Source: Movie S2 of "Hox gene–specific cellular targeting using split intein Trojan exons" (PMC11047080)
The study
The authors build Drosophila driver lines that give genetic access to cells expressing each Hox gene, while limiting damage to the gene used. They combine these with neurotransmitter-gene drivers (Split Gal4) to target subsets of neurons, then activate them and watch behaviour.

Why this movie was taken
It is part of the tests on neurons expressing the Hox gene Sex combs reduced (Scr), subdivided by neurotransmitter. Here the targeted cells are the cholinergic ones (Scr-p65AD with ChaT-Gal4DBD), made to express dTrpA1, a channel that activates neurons when warmed. One adult fly, decapitated, is filmed in colour under ordinary light; there is no fluorescent marker. Printed labels give the temperature: 18°C (green, before stimulation) and 31°C (red, during stimulation). The methods describe flies glued by the thorax above a Peltier plate; whether this fly was mounted that way is not stated. Playback is 3 times real speed; no clock or scale bar is visible in the frames supplied.

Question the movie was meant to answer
Does the fly's posture or movement differ between the two temperatures, and if so, which body parts are involved and when?

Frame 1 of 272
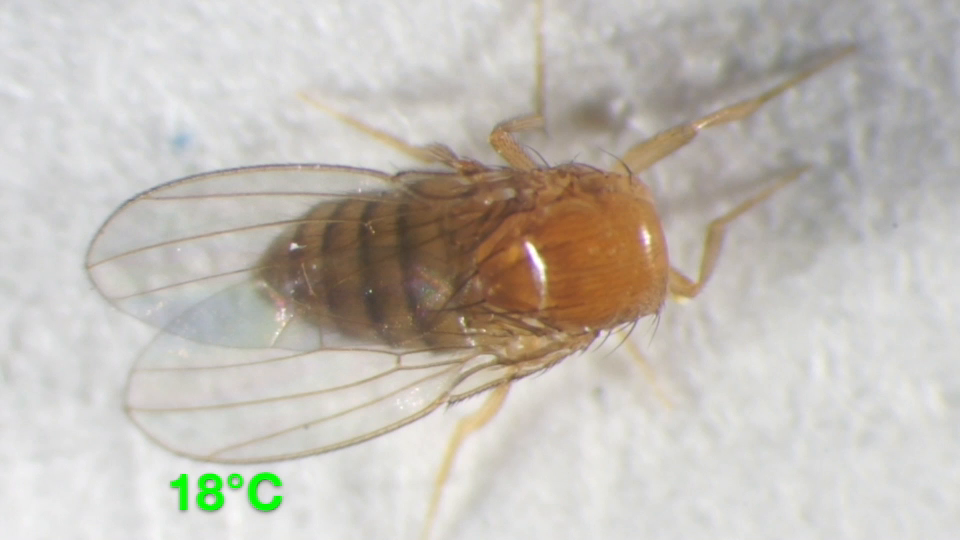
The ventral nerve cord of this decapitated fly is working without the brain. In flies generally, that cord holds the leg and wing motor circuits, and a headless fly can keep standing and make reflex movements, though it rarely walks on its own. Scr is known to mark the labial segment and the first thoracic segment, which carries the forelegs; with the head gone, the thoracic Scr cells are probably the main targets left. The two Split Gal4 halves form a working activator only in cells expressing both Scr and ChaT, which then make dTrpA1. Fly motor neurons are glutamatergic, so these cholinergic cells should be mostly excitatory interneurons and sensory neurons, acting on muscle indirectly. Warming to 31°C should open dTrpA1 and depolarise them, testing whether their drive moves the forelegs alone or spreads to other segments.

At 18°C the channel should be closed, so this is the unstimulated baseline. The legs are splayed around the body, with both forelegs reaching forward, one straighter than the other, and a middle leg flexed at its joints. The wings lie back along the abdomen, slightly parted, in a near-resting position. One frame cannot show whether the fly is still, nor whether its legs bear weight.

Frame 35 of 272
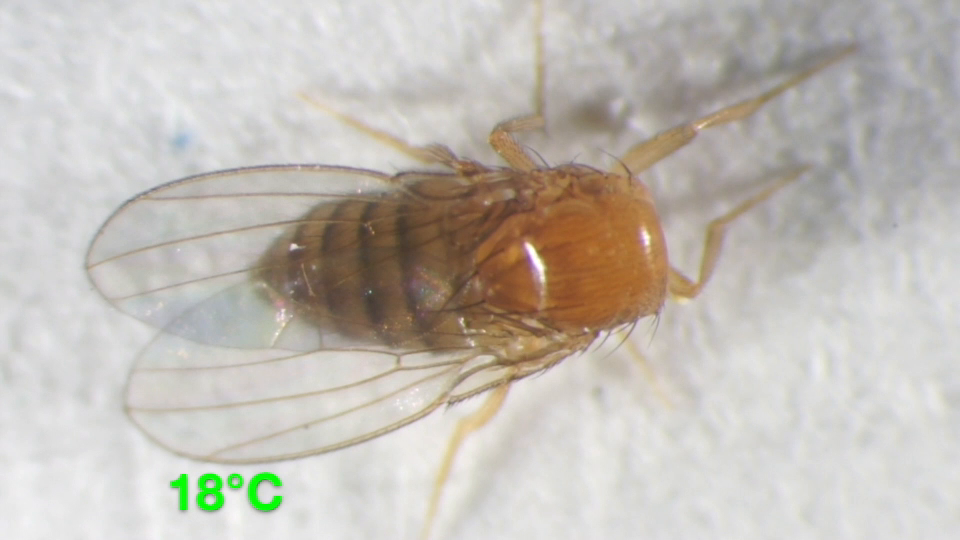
The headless fly stays still at 18°C, so the nerve cord is generating no visible stepping, grooming or wing movement while dTrpA1 should be closed. Both forelegs keep their forward reach with unchanged joint angles, the flexed middle leg stays flexed, and the wings remain folded back. Any shift of the abdomen is too slight to call a movement. This answers the first note's question about stillness, at least for these sampled moments; a brief twitch between them could be missed.

The quiet fits what is known of decapitated flies, whose leg circuits lack descending drive from the brain and seldom start movement unprompted. It also suggests that the Scr cholinergic cells are not driving obvious movement at this temperature. Stillness alone cannot tell a resting, responsive cord from a failing one, nor steady muscle tone from passive support by the surface or a mount. The response to warming will be the test.

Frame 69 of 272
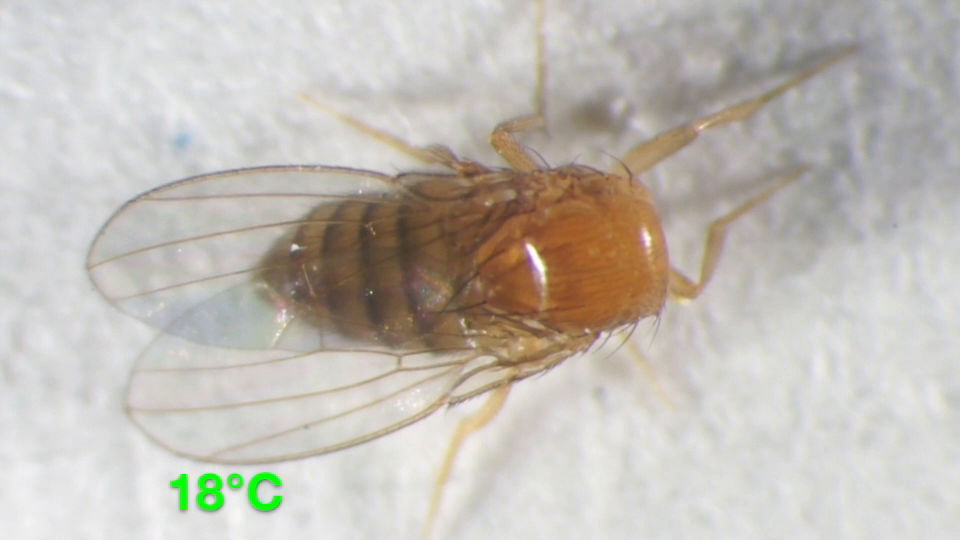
The nerve cord still produces no visible movement at 18°C: forelegs, flexed middle leg and wings all hold their earlier positions, and the abdomen does not bend. Since the start the thorax has settled over the surface by less than 1% of its own width, too little and too slow to look like a motor act. With dTrpA1 expected to be mostly closed, the Scr cholinergic cells probably add little drive, and the leg circuits downstream remain below the level needed to start a movement.

The longer quiet spell makes frequent spontaneous twitching less likely, so a clear change on warming would stand out from this baseline. It would not by itself prove that the targeted neurons caused it, because heat can also excite a fly's own temperature-sensitive cells. In other work, heated decapitated flies lacking the channel kept their posture apart from occasional bouts of grooming (PMC4525104), so an isolated groom would be weak evidence and sustained activity stronger; this movie shows no such control.

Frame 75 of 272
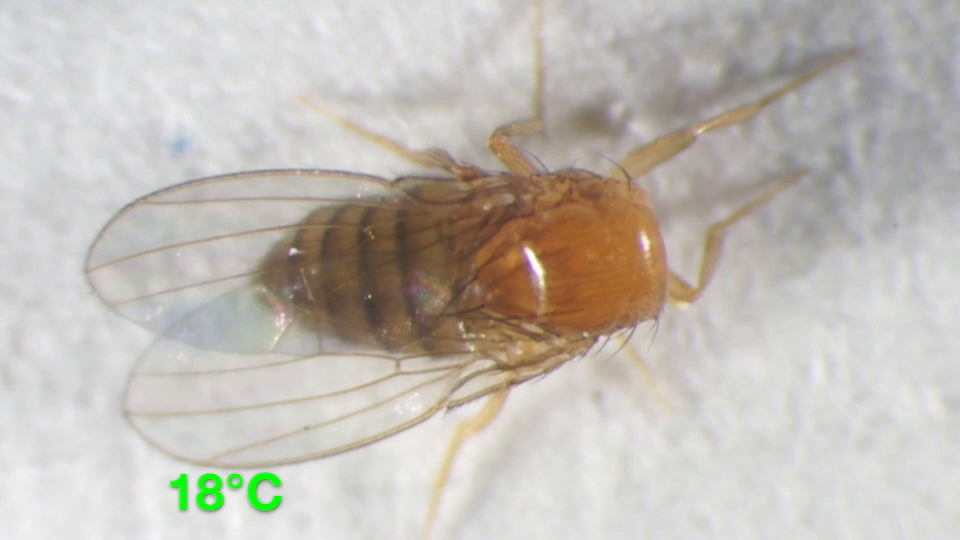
The nerve cord stays quiet at 18°C, and no leg, wing or abdominal segment moves relative to the rest of the body. The forelegs keep their reach, the middle leg keeps its flexed joints, and the wings stay folded back. At the end of the interval the whole fly shifts very slightly, but a speck on the surface beneath it shifts too, so this is probably a disturbance of the stage or camera, not muscle contraction.

This short stretch, followed closely, shows no visible twitch, so the Scr cholinergic neurons and their downstream motor circuits still give no sign of driving movement while dTrpA1 is expected to be mostly closed. If the small jolt was a real mechanical disturbance, it evoked no visible reflex, but it was too slight and too late in the interval to test whether the cord is responsive.

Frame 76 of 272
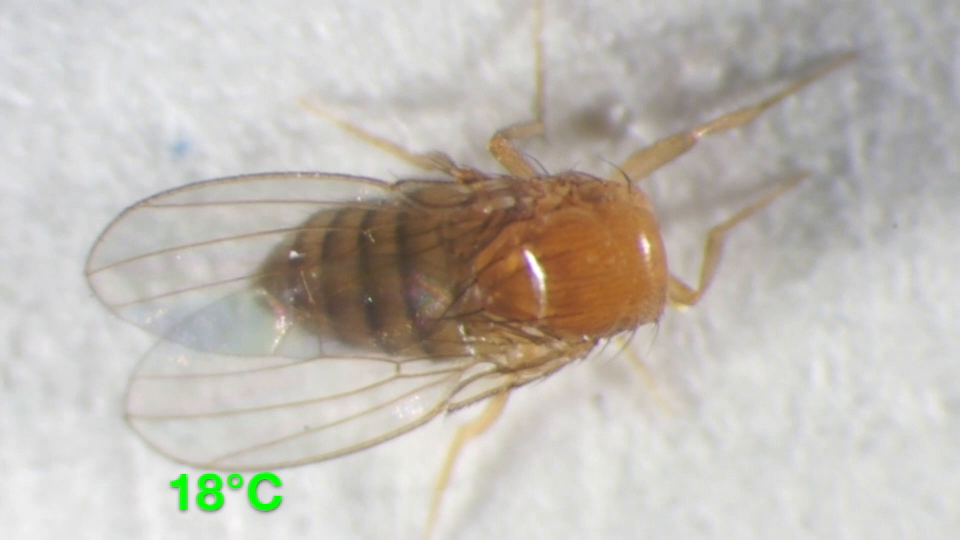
The nerve cord drives no visible movement in this single-frame step at 18°C. The forelegs, flexed middle leg, wings and abdominal segments keep their positions relative to the thorax. The fly and the speck on the surface again shift slightly together, which supports the earlier reading of a stage or camera disturbance rather than muscle contraction.

The foreleg tips keep the same place on the surface as the picture shifts, so the legs are neither stepping nor bracing against the disturbance. Without its head the fly has lost its eyes and ocelli, leaving mechanical input to the legs as the likeliest way to disturb it, and the lack of reaction says little about how excitable the leg circuits are. The label still marks the baseline, so there is no sign yet that dTrpA1 is activating the Scr cholinergic neurons.

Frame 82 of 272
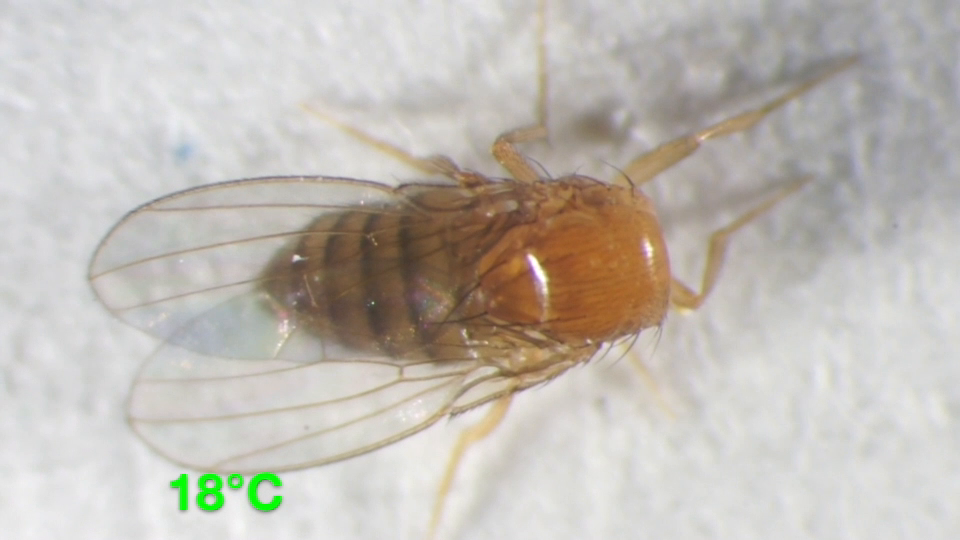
The nerve cord remains quiet at 18°C. The forelegs, flexed middle leg, wings and abdominal segments keep their positions relative to the thorax, so the Scr cholinergic neurons still show no sign of driving movement. The small displacement again carries the fly and the speck on the surface together, which fits a moving stage or camera rather than muscle contraction.

In other work, the femoral chordotonal organs sense substrate vibration and send it to leg circuits in the cord, a pathway that decapitation should spare. If the surface itself was being jolted, that input evoked no visible leg response here. If only the camera moved, the fly felt nothing, so this does not tell us how excitable the cord is.

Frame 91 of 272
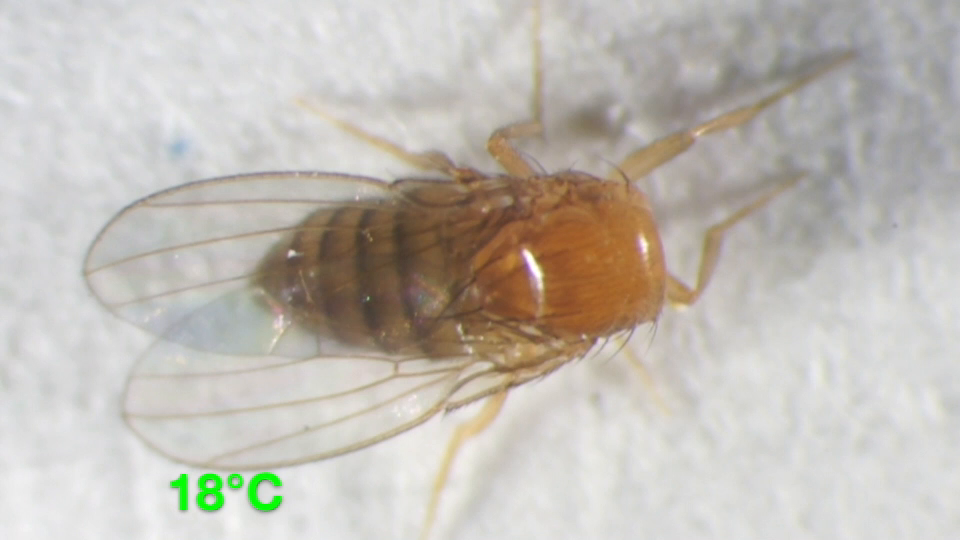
The nerve cord still drives no visible movement at 18°C. The forelegs, flexed middle leg, wings and abdominal segments all keep their positions relative to the thorax. A small displacement late in the interval again carries the fly and the surface speck together. Had leg muscles pushed the body, the leg joints would have changed angle as the thorax moved over planted feet. Instead the visible leg tips shift with the body and the joint angles hold, which further supports a stage or camera movement.

In other work, dTrpA1 begins to open strongly only in the mid-twenties °C, so the Scr cholinergic neurons are probably still without its depolarising current. This extends the quiet baseline but does not yet test what those neurons can drive.

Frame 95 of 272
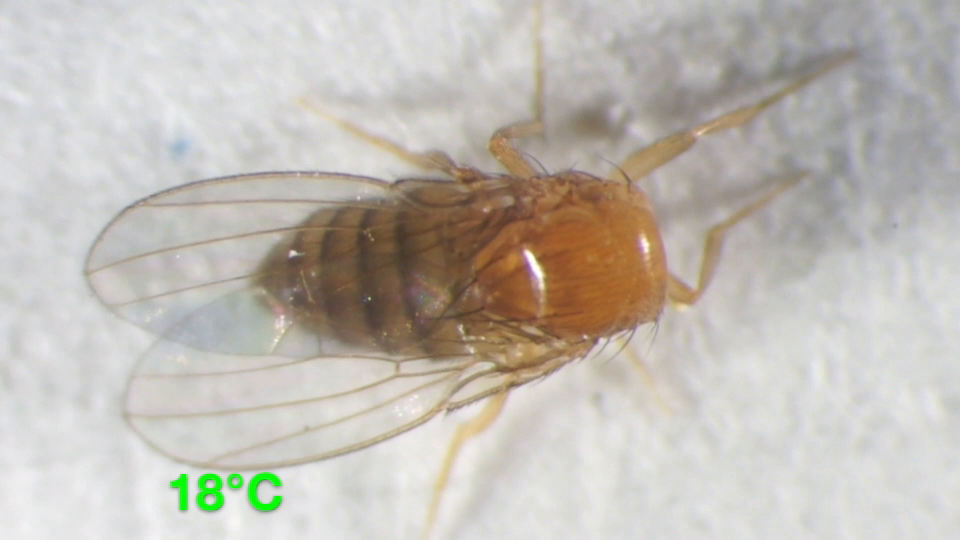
The nerve cord remains quiet at 18°C, with the forelegs, flexed middle leg and wings all holding their positions relative to the thorax. At the end of the interval the fly and the marks on the surface again shift together by a very small amount, so this is still best read as stage or camera movement.

The abdomen gives one more check. Its segments keep the same spacing and its tip does not bend, so the abdominal muscles show no visible contraction, and neither pumping nor curling is apparent over these few frames. The abdominal motor circuits lie behind the first thoracic segment, where Scr is mainly expected, so any later abdominal movement would suggest that activity had spread along the cord, or that heat had acted on the abdomen by another route. For now, nothing suggests that the Scr cholinergic neurons are driving movement.

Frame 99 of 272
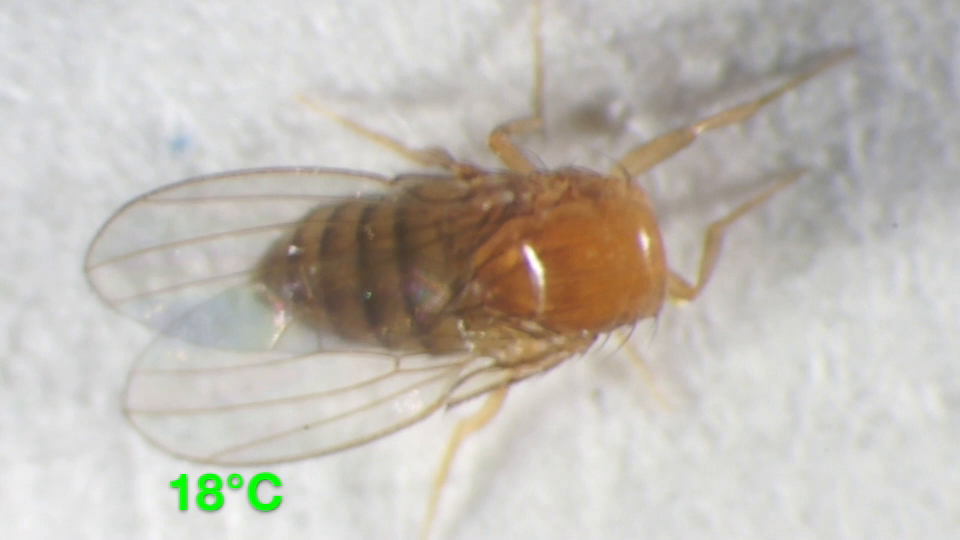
The nerve cord still drives no visible movement at 18°C: the forelegs keep their reach, the middle leg its flexed joints, and the abdominal segments their spacing. Wings, body and surface speck are jolted together, by up to about 4% of the thorax's width in one frame and mostly at the end of the interval, while the thorax holds its place over the surface to within about 0.3%. This fits the stage or camera disturbance described earlier. A softening of the fly's outline at the same moment means that very fine tremor could not be seen.

The wings stay folded back and move with the thorax, showing no sign of opening. In flies generally, wing motor neurons lie mainly in the second thoracic segment, just behind the Scr-rich foreleg segment, and the hinge can probably hold a folded wing with little muscle activity. Wing rest is therefore weak evidence of a silent cord, whereas later wing extension would point to active drive reaching the neighbouring segment. The Scr cholinergic neurons give no sign of that drive yet.

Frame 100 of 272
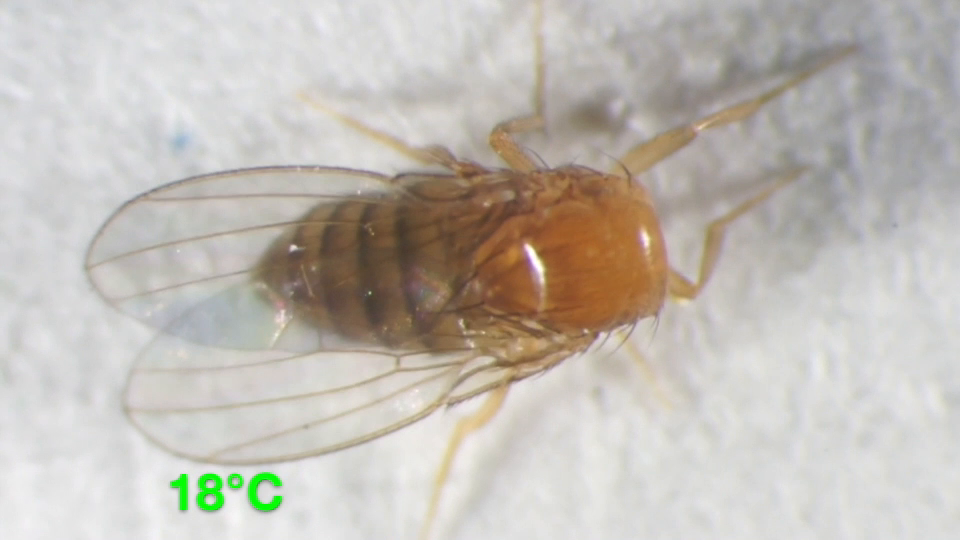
The nerve cord drives no visible movement in this single-frame step at 18°C, so the Scr cholinergic neurons still show no sign of recruiting muscle. The forelegs, flexed middle leg and wings keep their positions relative to the thorax, and the abdominal segments keep their spacing. Fine detail on the body is crisper because focus has recovered, not because the cuticle or its muscles changed.

The visible hind leg also stays stretched back beside the abdomen. In flies generally, hind-leg motor neurons lie mainly in the third thoracic segment, two segments behind the foreleg circuits where most of the targeted thoracic Scr cells are expected. Its rest posture therefore gives another baseline for judging whether later activity spreads along the cord. One step is too brief to rule out a slow change in muscle tone.

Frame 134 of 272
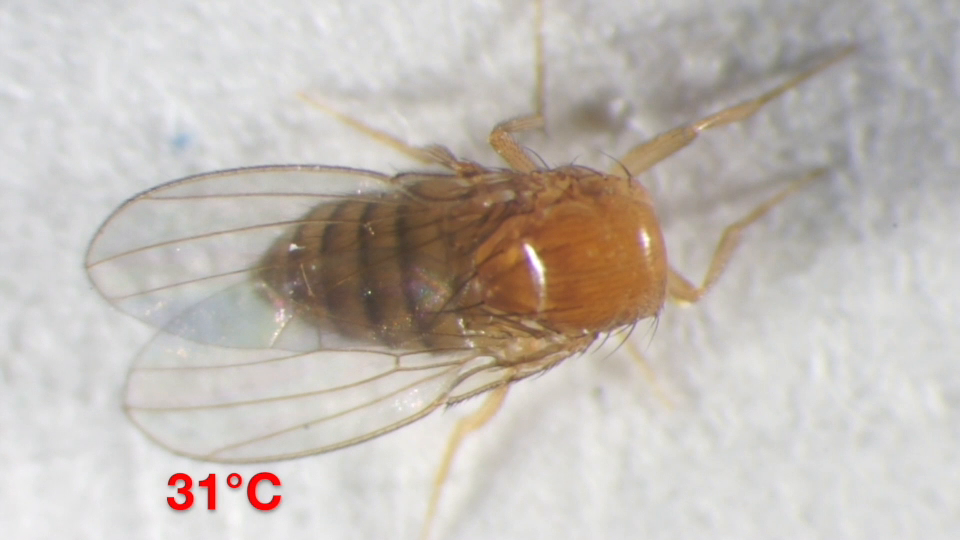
The nerve cord now drives its first visible movement, a few frames after the label changes to 31°C. The more flexed foreleg, apparently the fly's right, still holds its baseline pose when the new label appears. It then sweeps back against the front of the thorax, so fast that it almost smears away for about four frames, and returns. It settles slightly farther forward than before, its bend near the body opened and its tip displaced outward, and holds there. The thorax moves by less than 1% of its width and the surface not at all, so this is muscle-driven leg movement, unlike the earlier stage or camera shifts.

Warming has probably opened dTrpA1 in the Scr cholinergic neurons, whose acetylcholine release could excite foreleg motor circuits directly or through interneurons. The label switches faster than a fly would warm by 13°C, so the cord's true temperature now is unknown. The foreleg belongs to the first thoracic segment, where Scr is mainly expected. The other foreleg, the middle and hind legs and the wings show no clear change, so there is no sign yet of spread. The one-sided response may reflect unequal excitation or leg loading. A single sweep could also be spontaneous, since decapitated flies without the channel groom occasionally (PMC4525104).

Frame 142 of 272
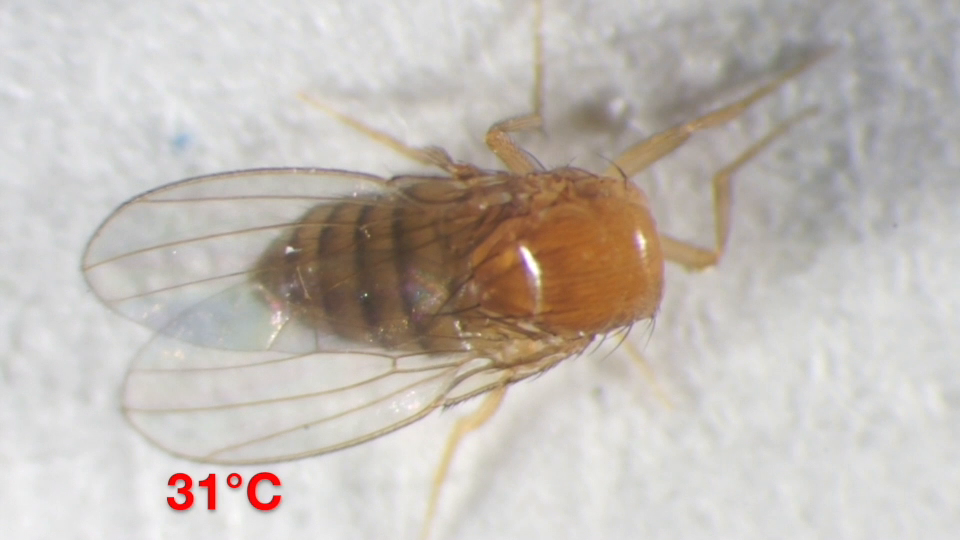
The nerve cord now drives a second fast sweep of the same foreleg, this time ending in a different posture: the leg draws its knee back toward the thorax, blurs as it sweeps rapidly across the front, then stops with its upper segment reaching forward and its tip nearer the other foreleg. It broadly holds that pose for the rest of the interval. A quick sweep followed by a hold suggests coordinated bursts from several foreleg motor pools, probably recruited by the dTrpA1-activated Scr cholinergic neurons, rather than one steadily rising contraction. Two movements are too few to call it stepping or grooming, though either circuit could be partly engaged.

As the hold begins, the thorax, abdomen and wings shift backward by 2-3% of the thorax's width while the surface and the visible middle and hind leg tips stay nearly in place, and the opposite foreleg's tip begins to draw back. The middle leg's knee is carried back with the body over its planted tip. This differs from the earlier stage shifts and may be foreleg muscles pushing the body back. The wings remain folded and the abdomen does not bend.

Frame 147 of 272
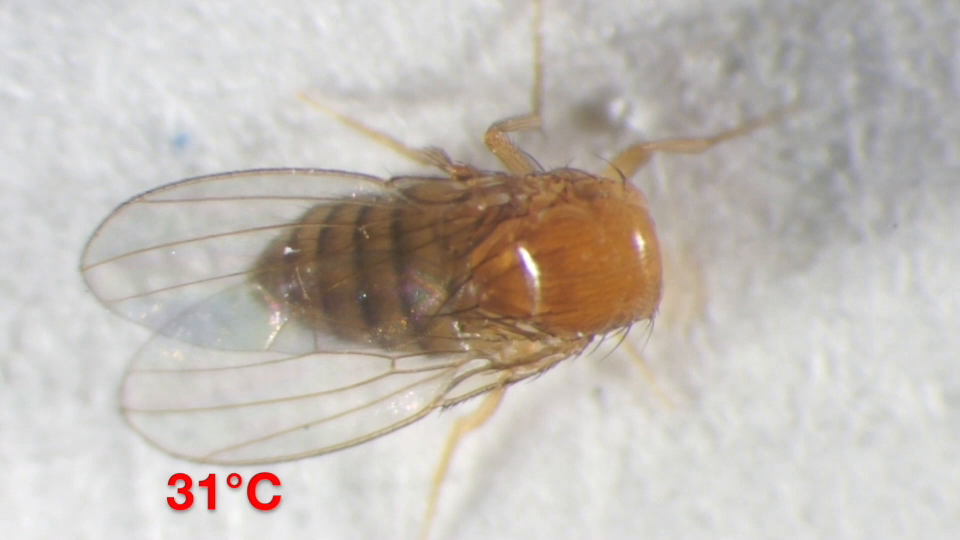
The nerve cord now drives both forelegs, so the response is no longer one-sided, which strengthens the last note's hint that the opposite foreleg was drawing back. That leg, nearly straight before, retracts over several frames: its tip pulls inward, its knee moves closer to the thorax and a clear bend appears between its segments. The right foreleg behaves differently, with a brief blur and a moment in almost its former pose while its outer segments are still moving, then a sweep back in front of the thorax so fast that it nearly smears away.

The dTrpA1-activated Scr cholinergic neurons are probably exciting both halves of the first thoracic segment, either directly on each side or through neurons crossing the midline. The unequal speeds suggest different motor pools or phases on each side, but no stepping or grooming rhythm is yet established. The body slides back a further 1% or so of the thorax's width, but the middle and hind legs, wings and abdomen make no movement of their own, so visible activity remains confined largely to the foreleg segment, more like local drive than a whole-body heat response.

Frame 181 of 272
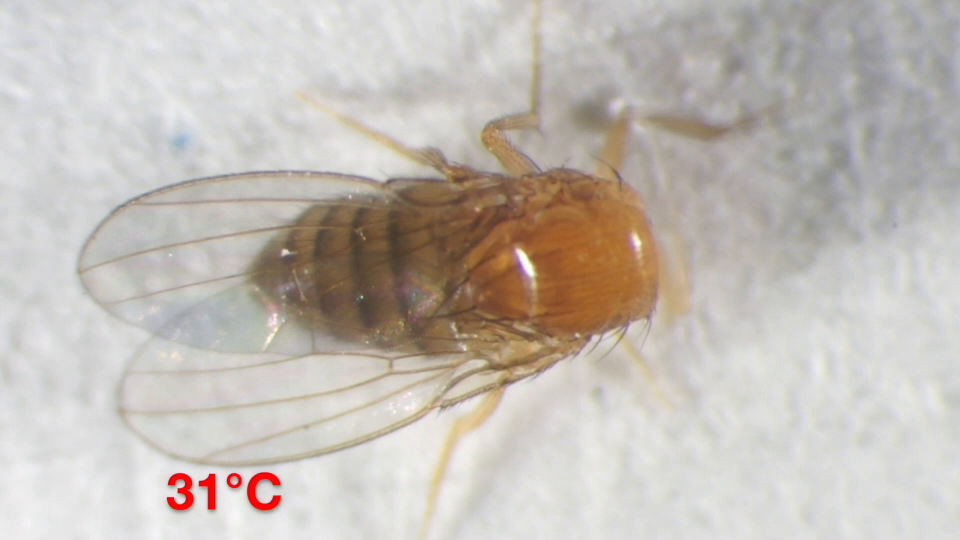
The nerve cord now drives sustained, coordinated activity of both forelegs, and the pattern looks like foreleg rubbing, a grooming movement. From soon after the last note the two legs reach in front of the thorax and their distal segments meet or overlap near the midline in most frames, through a long first bout. They then part abruptly: the left knee is thrown outward with its lower leg reaching forward, while the right leg is pulled close against the thorax and smears there. Blur in most frames shows fast movement. In other work, single rubs and sweeps repeat at about 5-7 per second (PMC8694699), probably too fast for this speeded-up movie to resolve, and contact cannot be proven from above.

Headless flies lacking the channel can groom in occasional bouts (PMC4525104), so the cord holds suitable circuits. The dTrpA1-activated Scr cholinergic neurons probably recruit them, through interneurons or by mimicking foreleg touch input; uncoordinated excitation of both legs is less likely but possible. The body creeps steadily backward over the surface, by about 2% of the thorax's width, probably pushed by the forelegs. The middle and visible hind leg tips hold their stance and the wings stay folded, so drive remains largely in the first thoracic segment.

